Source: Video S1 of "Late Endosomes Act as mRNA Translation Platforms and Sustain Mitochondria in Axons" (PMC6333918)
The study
The authors culture eye primordia from Xenopus laevis embryos and image the axons of retinal ganglion cells. They ask how RNAs are localised and translated at particular sites in axons, and whether endosomes have any part in this.

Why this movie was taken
To film RNA and endosomes together in living axons. Cy3-UTP, injected into blastomeres of the early embryo, is built into newly made RNAs, including rRNAs and mRNAs, so RNA granules appear red. Green is GFP-Rab5a (label for early endosomes) or GFP-Rab7a (label for late endosomes). Spinning-disk confocal live imaging. The first and last frames show different fields, so the file appears to join separate clips; which clip has which Rab is not labelled in the frames seen. The printed clock reads 0.00 s in the first frame and 119.65 s in the last, and may restart between clips. Scale bar 5 µm in each. White arrowheads were added by the authors.

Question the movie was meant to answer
How do RNA granules and each type of endosome behave relative to one another along the axon over time?

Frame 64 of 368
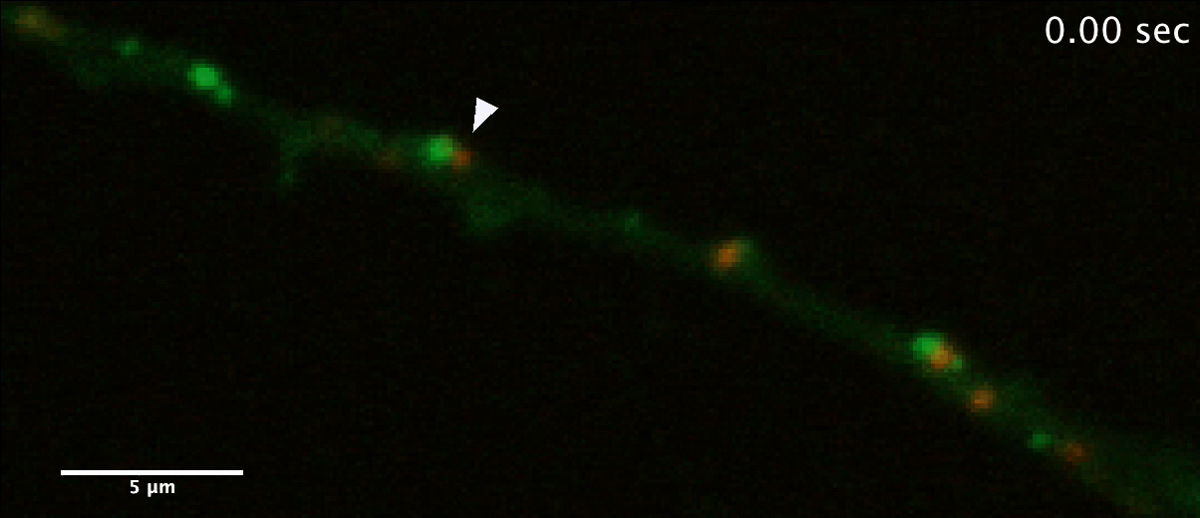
A retinal ganglion cell axon carries RNA and membrane organelles far from its cell body, so proteins can be made locally. From other work, RNA granules and endosomes both travel on axonal microtubules, driven by kinesins and dynein; Rab5a marks early endosomes that receive endocytosed cargo, Rab7a late endosomes that mature towards lysosomes. Cy3-UTP reports newly made RNA of several classes, so a granule could hold mRNA, ribosomes or both. The experiment asks whether granules and endosomes merely share a narrow track or stay physically associated. The opening title identifies this first axon as expressing GFP-Rab5a.

At time zero, this axon stretch holds discrete GFP-Rab5a early endosomes against a fainter GFP haze, probably Rab5a not bound to visible endosomes. Several RNA granules sit against endosomes: the arrowed one lies at an endosome's flank, its centre roughly half a micrometre away, and another partly overlaps a bright endosome farther along. The side-by-side offset suggests RNA docked on the outer surface rather than inside the lumen, although signals recorded one after the other could shift moving particles. Pairing is not universal, since some endosomes carry no detectable RNA and at least one granule has little Rab5a signal. A single frame cannot separate tethering from chance crowding; shared movement or prolonged contact would favour tethering.

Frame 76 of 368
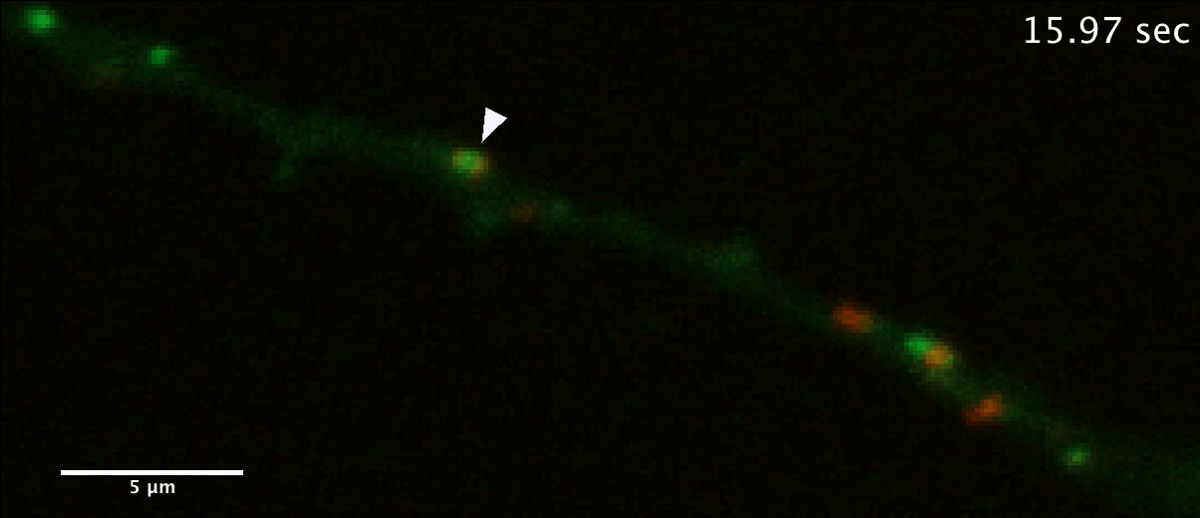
RNA granules and endosomes here move as separate motor cargoes, yet two pairs stay together, which strengthens the case for tethering over chance crowding. The arrowed endosome creeps about 0.8 µm along the axon over 16 s with its RNA still at its edge, though the two now overlap more. The pair farther along barely moves and also stays joined.

A fainter granule gives a useful contrast: it approaches the arrowed endosome, passes it within about 5 s at roughly 0.5 µm/s, then slows beyond it without joining. Another granule, after lingering beside Rab5a signal, runs about 3 µm the same way at up to 0.5 µm/s, mostly without bright Rab5a, so some RNA probably travels without an early endosome. A bright endosome with no detectable RNA goes the opposite way at about 0.3 µm/s, leaving its smaller neighbour behind. Such runs suggest microtubule motors, but the cell body's direction is unknown, so I cannot assign kinesin or dynein.

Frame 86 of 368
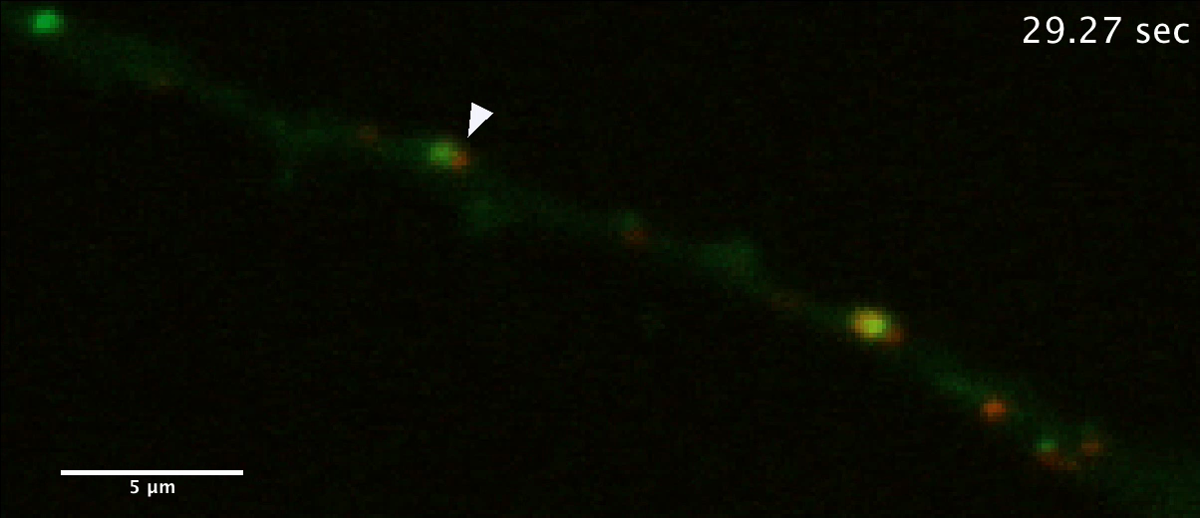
Endosomes here act as moving platforms that RNA can join, ride and sometimes leave. The strongest evidence is the unarrowed pair: a bright granule, previously free, closes the gap of about 2 µm by about 24 s and comes to overlap the endosome. The endosome then shifts about 1 µm within 5 s in the direction the newcomer came from, with its original granule still on the opposite side. That shared run favours tethering, probably with one set of motors hauling the complex. The arrowed pair also moves about 0.7 µm together, its RNA still trailing at the edge.

Contact alone does not ensure attachment. A smaller endosome runs up to another bright granule, touches it for a few seconds, then retreats while that granule stays put; fainter RNA appears to leave with the endosome.

On the other side of the arrowed pair, the small endosome that had been left behind catches the larger RNA-poor one at about 0.4 µm/s and they become a single spot, consistent with docking or fusion, although overlap below the resolution limit would look the same.

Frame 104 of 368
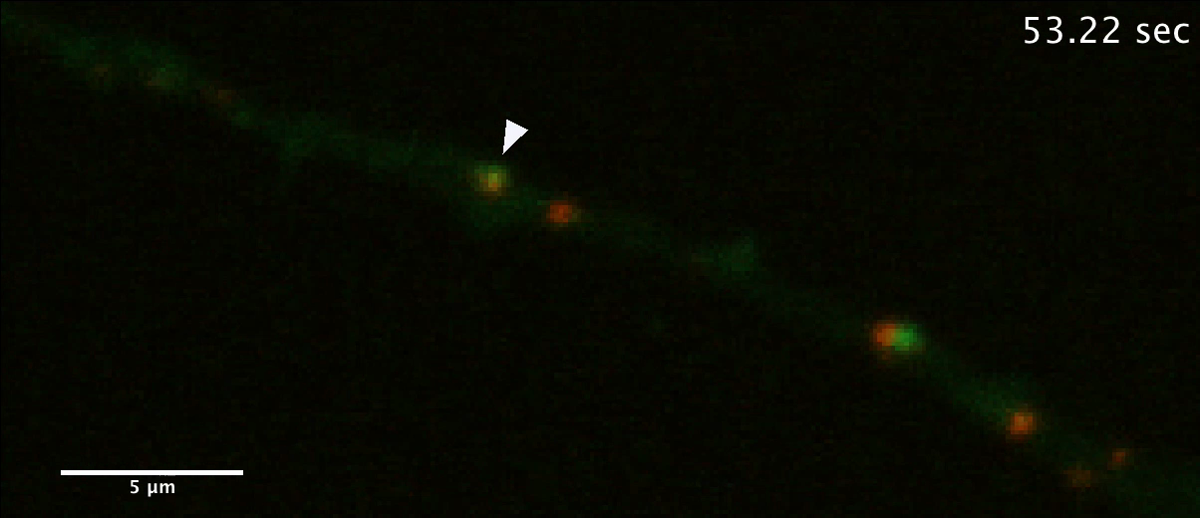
RNA is unloaded here as well as carried: one granule leaves a pair and travels alone while another stays on the endosome. At the unarrowed endosome, RNA shifts to the flank facing the arrowed pair, and by about 40 s a bright granule has peeled off. It covers roughly 8 µm in 13 s, barely moving until about 43 s and then running at about 0.6 to 0.8 µm/s, and ends about 2 µm short of the arrowed endosome. It has no visible Rab5a partner, so it probably has its own motors or rides an unlabelled carrier. Whether it is the recent arrival is unclear.

The arrowed endosome advances about 1.5 µm and still has RNA at 53 s, but that RNA changes sides. It may roll around the membrane, or a faint granule nearby may have replaced it, so unbroken tethering is not proven. Several neighbours make a similar late shift, so some shared axoplasmic drift is possible.

Two endosomes leave at opposite ends, one at up to 0.8 µm/s.

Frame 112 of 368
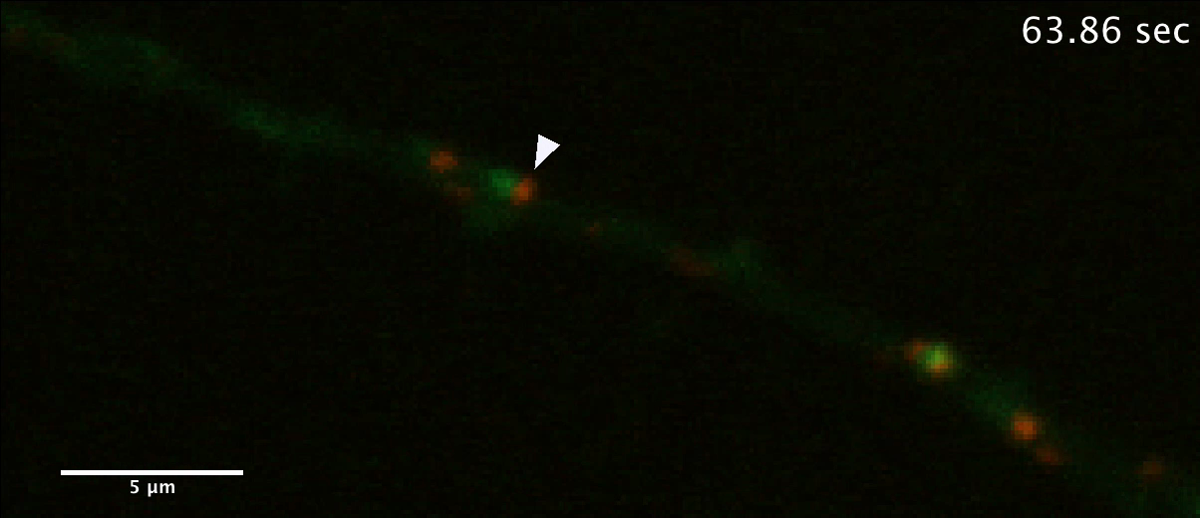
RNA is passing across an endosome rather than simply sitting on it. The free granule that came from the other pair reaches the arrowed endosome by about 58 s, covering the gap at roughly 0.3 µm/s, and its RNA merges with the RNA already docked there. By 61 s most of the signal lies on the endosome's opposite side. At 64 s one granule is about 1.7 µm beyond, still moving the same way at a similar speed, while another remains on the near flank. The simplest reading is a brief pass with the resident left tethered, but the overlap means the two could have swapped places. The endosome itself moves little, so the departing RNA probably has its own motor.

The other endosome shifts about 1 µm the opposite way, mostly within 3 s, with RNA still attached and now partly trailing. A bright granule ahead of it stays put and two fainter ones diverge, so axoplasmic drift cannot explain these movements.

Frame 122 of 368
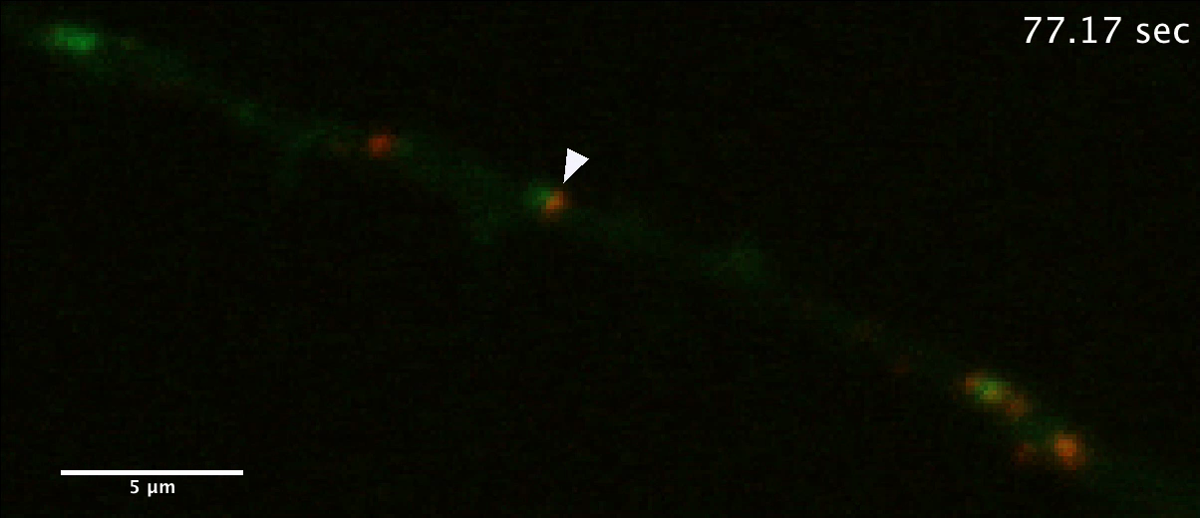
The RNA left on the arrowed endosome behaves as tethered cargo. The pair advances about 1 µm over 13 s, away from the granule that passed, with RNA overlapping the endosome or sitting on its leading edge. Their offset vanishes and returns between time points, so RNA may wobble on the membrane, or successive exposures may shift a moving pair; this weakens the earlier suggestion that the RNA rolled around the endosome.

The departing granule pauses with no obvious Rab partner from about 66 to 75 s, then runs 1.3 µm farther at 0.5 µm/s. Stop-and-go movement fits intermittent motor engagement.

The other endosome carries RNA on both flanks as it moves about 1.7 µm, mainly after 69 s. The bright granule ahead moves about 1.3 µm the same way, so local drift could contribute, although a Rab-labelled patch between the two pairs stays fixed.

At the opposite end, an endosome with no clear RNA enters at roughly 0.5 µm/s, then slows.

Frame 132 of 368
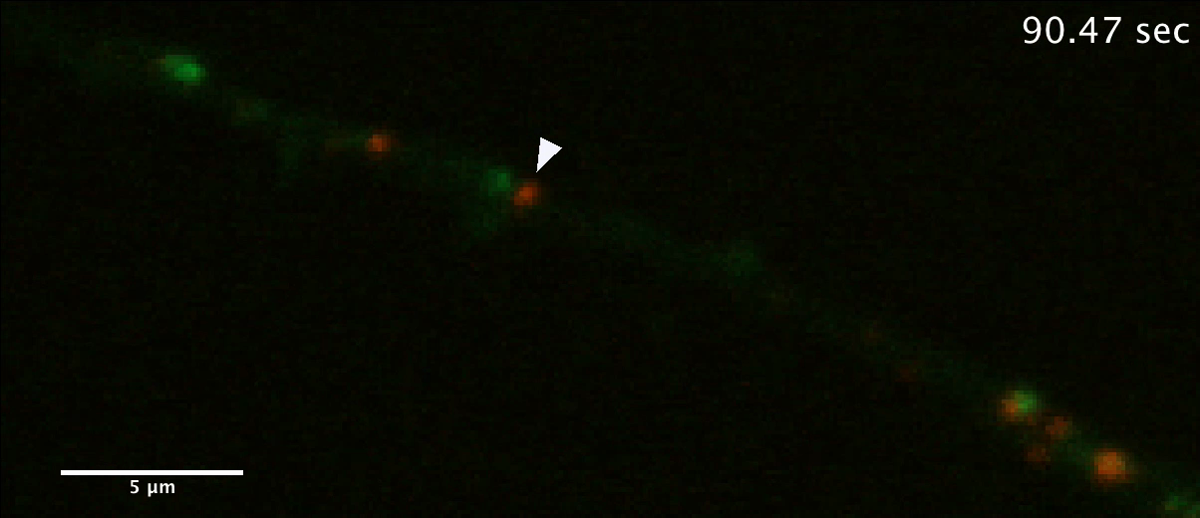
The arrowed endosome reverses, heading back toward the granule that passed it, and its RNA follows. The pair covers about 0.7 µm by 82 s, slips back slightly, then the endosome jumps about 0.8 µm in the last 3 s while the RNA lags, opening a gap of about 0.8 µm. That could be a stretched link, the start of release, or partly a delay between exposures. The RNA was on the leading side last interval and now trails on the same flank. A simple exposure delay should flip with direction, so docking at one site on the membrane is likelier. Reversal suggests opposing motors, though I cannot identify them.

The passed-on granule ends where it began. An endosome without clear RNA advances toward it, about 3 µm in runs and pauses.

The other endosome moves about 1 µm, keeping trailing RNA, while the RNA ahead is now clearly separate. That RNA and the bright granule each shift about 1.3 µm, but a fainter neighbour only 0.4 µm, so uniform drift is insufficient.

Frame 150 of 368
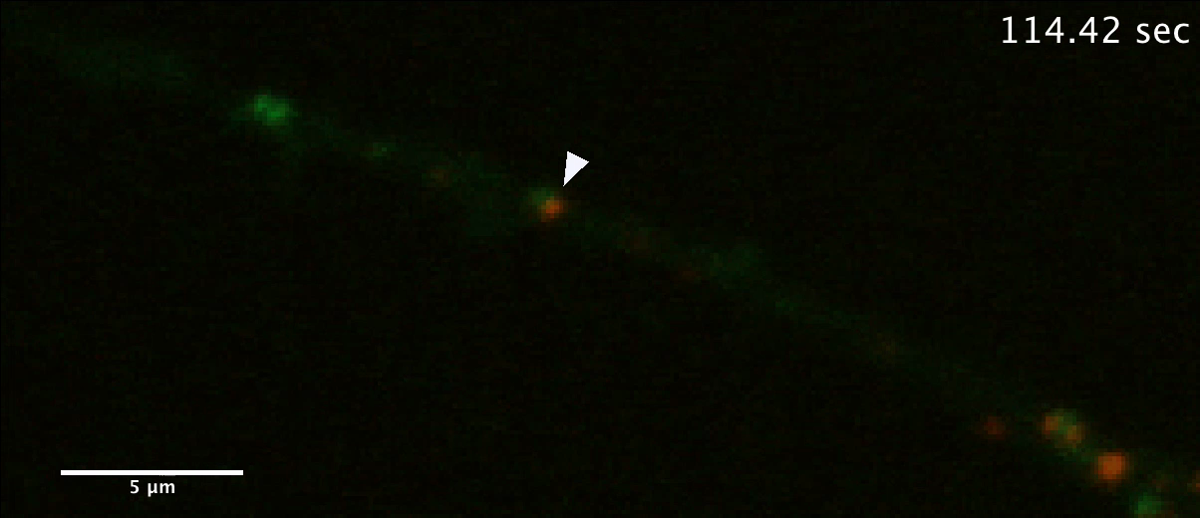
The gap at the arrowed pair was a transient stretch or an exposure lag, not release. By 93 s the endosome overlaps its RNA again, and the two creep about 0.5 µm together until 114 s. The RNA lies on the endosome's opposite side at 98–101 s, then back on the original flank from 106 s, which weakens my suggestion of one fixed docking site. It probably pivots on a flexible link or moves over the membrane, although exchange of granules is not excluded.

Passing traffic shows that proximity alone does not capture RNA. The passed-on granule speeds up to about 1 µm/s, meets the oncoming RNA-poor endosome near 98 s, and is 2–3 µm beyond it by 101 s. That endosome continues toward the arrowed pair. Fainter RNA also approaches the pair from the other side at about 0.5 µm/s.

The other endosome stays put until 101 s, then carries RNA about 1.3 µm toward the stationary bright granule, passing a small granule that heads the opposite way.

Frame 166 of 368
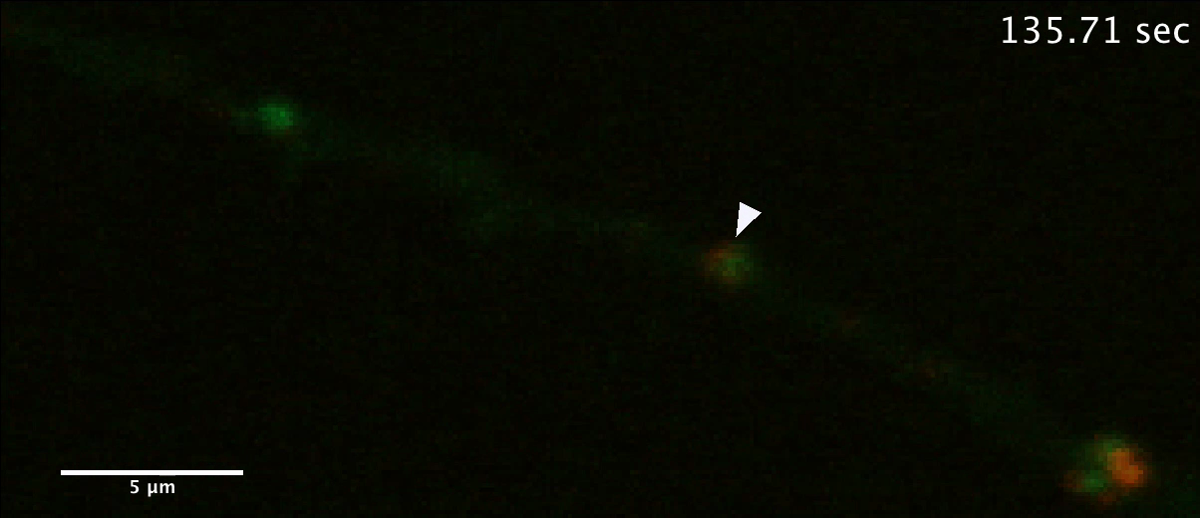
The endosome now hauls its RNA on a long motor-driven run, the strongest sign of tethering in this clip. After resting until 117 s, the arrowed endosome heads toward the other RNA-bearing endosome, covering about 5 µm by 136 s: slowly at first, at about 0.7 µm/s from 128 to 130 s, then slower again. Its RNA swings from the leading to the trailing edge as the run begins and stays behind. The offset widens to nearly 1 µm in the fast phase and shrinks afterwards, as a flexible link would, though exposure delay could contribute. A large RNA-poor endosome behind barely moves, so bulk drift is unlikely. The pair slows where the faint, fixed Rab patch lay; whether they interact is unclear.

The other endosome closes on the bright granule by 125 s, and the small granule reaches it from behind. They stay clustered for at least 10 s, consistent with capture. Another endosome arrives alongside from the opposite direction, so crowding also remains possible.

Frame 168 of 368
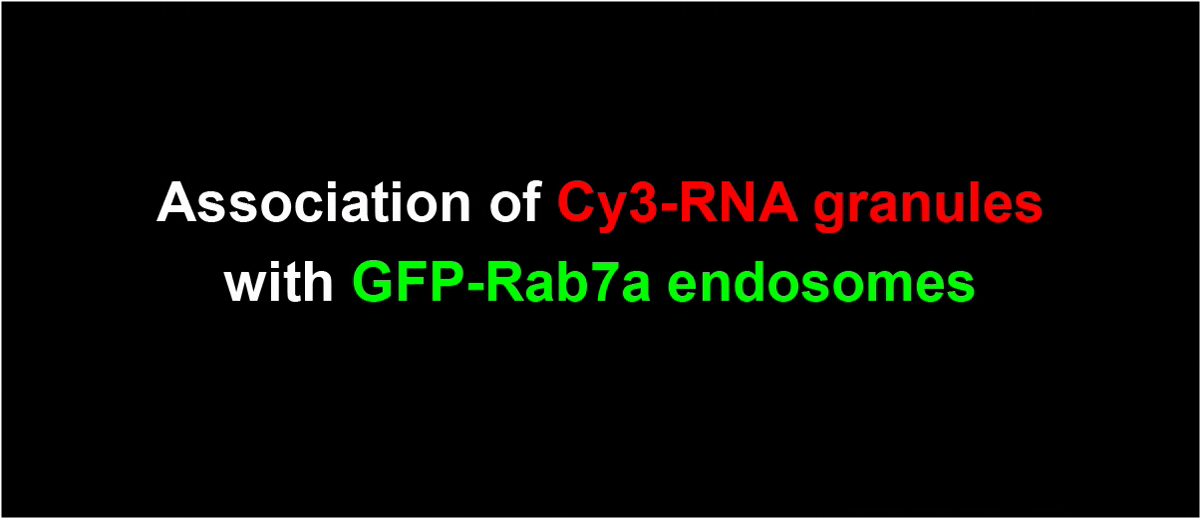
The system shows nothing new here: the last time point of the first axon, at 135.71 s, repeats unchanged, with RNA still on the arrowed endosome, and a title then introduces GFP-Rab7a endosomes. The axon just watched was titled GFP-Rab5a, so the stop-and-go movements, reversals and RNA exchanges described so far belong to early endosomes.

The next clip asks whether RNA also associates with late endosomes. In other cells, early endosomes mature by exchanging Rab5 for Rab7 [PMC7239660], and Rab7 effectors can recruit either dynein (RILP) or kinesin (FYCO1) [PMC6331085], so RNA could stay attached through maturation or dock afresh on the late endosome. Separate axons labelled for one Rab each cannot distinguish these routes. Useful evidence would again be prolonged contact and shared runs or reversals, especially where other granules pass without joining.

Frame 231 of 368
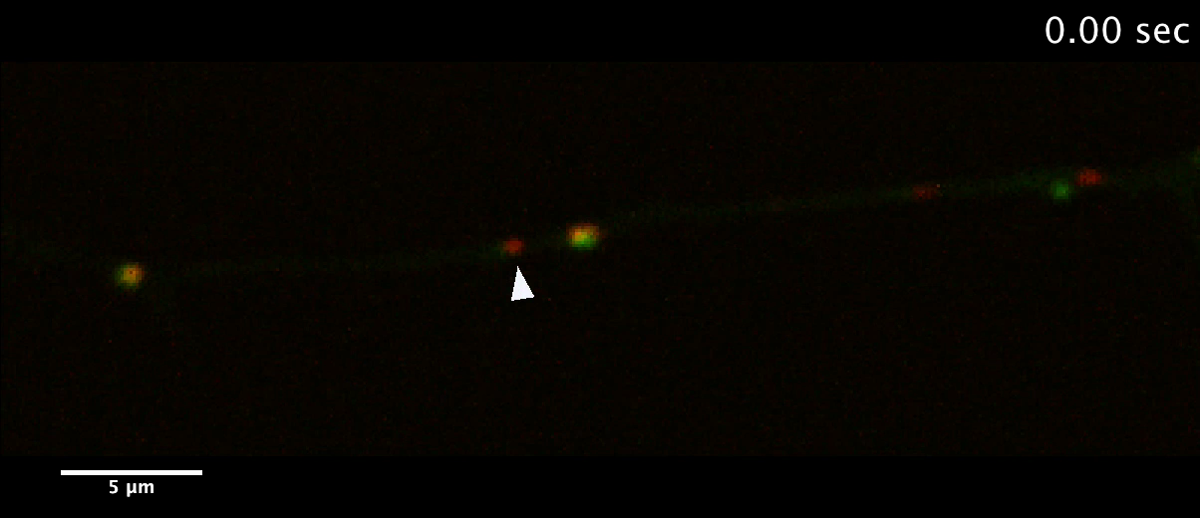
This second axon, labelled by GFP-Rab7a according to the preceding title, carries few, well-spaced late endosomes, and RNA is already on some of them at time zero. Two bright endosomes overlap RNA almost completely. A third has a granule about 1 µm to one side, near enough for contact or a loose link but also for chance proximity. The fainter Rab7a along the axon is probably cytosolic protein or vesicles too small to resolve.

The arrowed granule has no clear Rab7a partner and sits about 2.5 µm from the nearest RNA-bearing endosome; another lone granule lies farther along. RNA therefore need not be on a late endosome, though these granules could ride early endosomes or other unlabelled carriers. With endosomes this sparse, overlap by crowding is less likely than in the first axon, but nothing has moved yet. The useful test is whether the arrowed granule reaches its neighbour and then stays or passes.

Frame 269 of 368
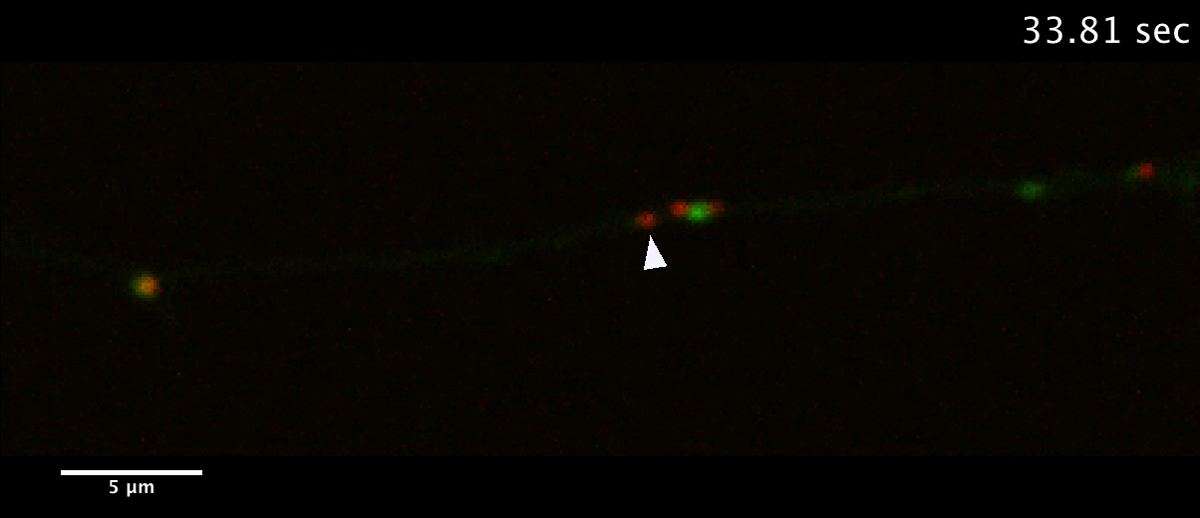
Late endosomes carry RNA and also release it, while free RNA crosses this axon far faster than the endosomes do. The endosome nearest the arrowed granule rests until about 3.5 s, then runs about 3.5 µm in 6 s, near 0.6 µm/s, with RNA in contact throughout, which favours tethering. Once parked, it keeps RNA on its trailing flank. Near 15 s RNA also appears on the far flank and part of it peels off, running about 17 µm at 2 µm/s past the RNA-poor third endosome without pausing. The granule beside that endosome at the start leaves the field within 2 s, and the other lone granule passes it at about 3 s, so these meetings were chance. A faint resting granule comes the opposite way and joins the parked endosome's far flank by about 30 s.

The arrowed granule backs away about 2.5 µm, reverses, then sprints about 7 µm in 6 s, with only faint Rab7a trailing it. It halts beside the docked RNA by 22 s and stays at least 12 s, still 1.5–2 µm from the endosome's centre. That suggests capture, but a shared roadblock could also stop both.

The isolated RNA-bearing endosome shifts about 1 µm late, its RNA with it.

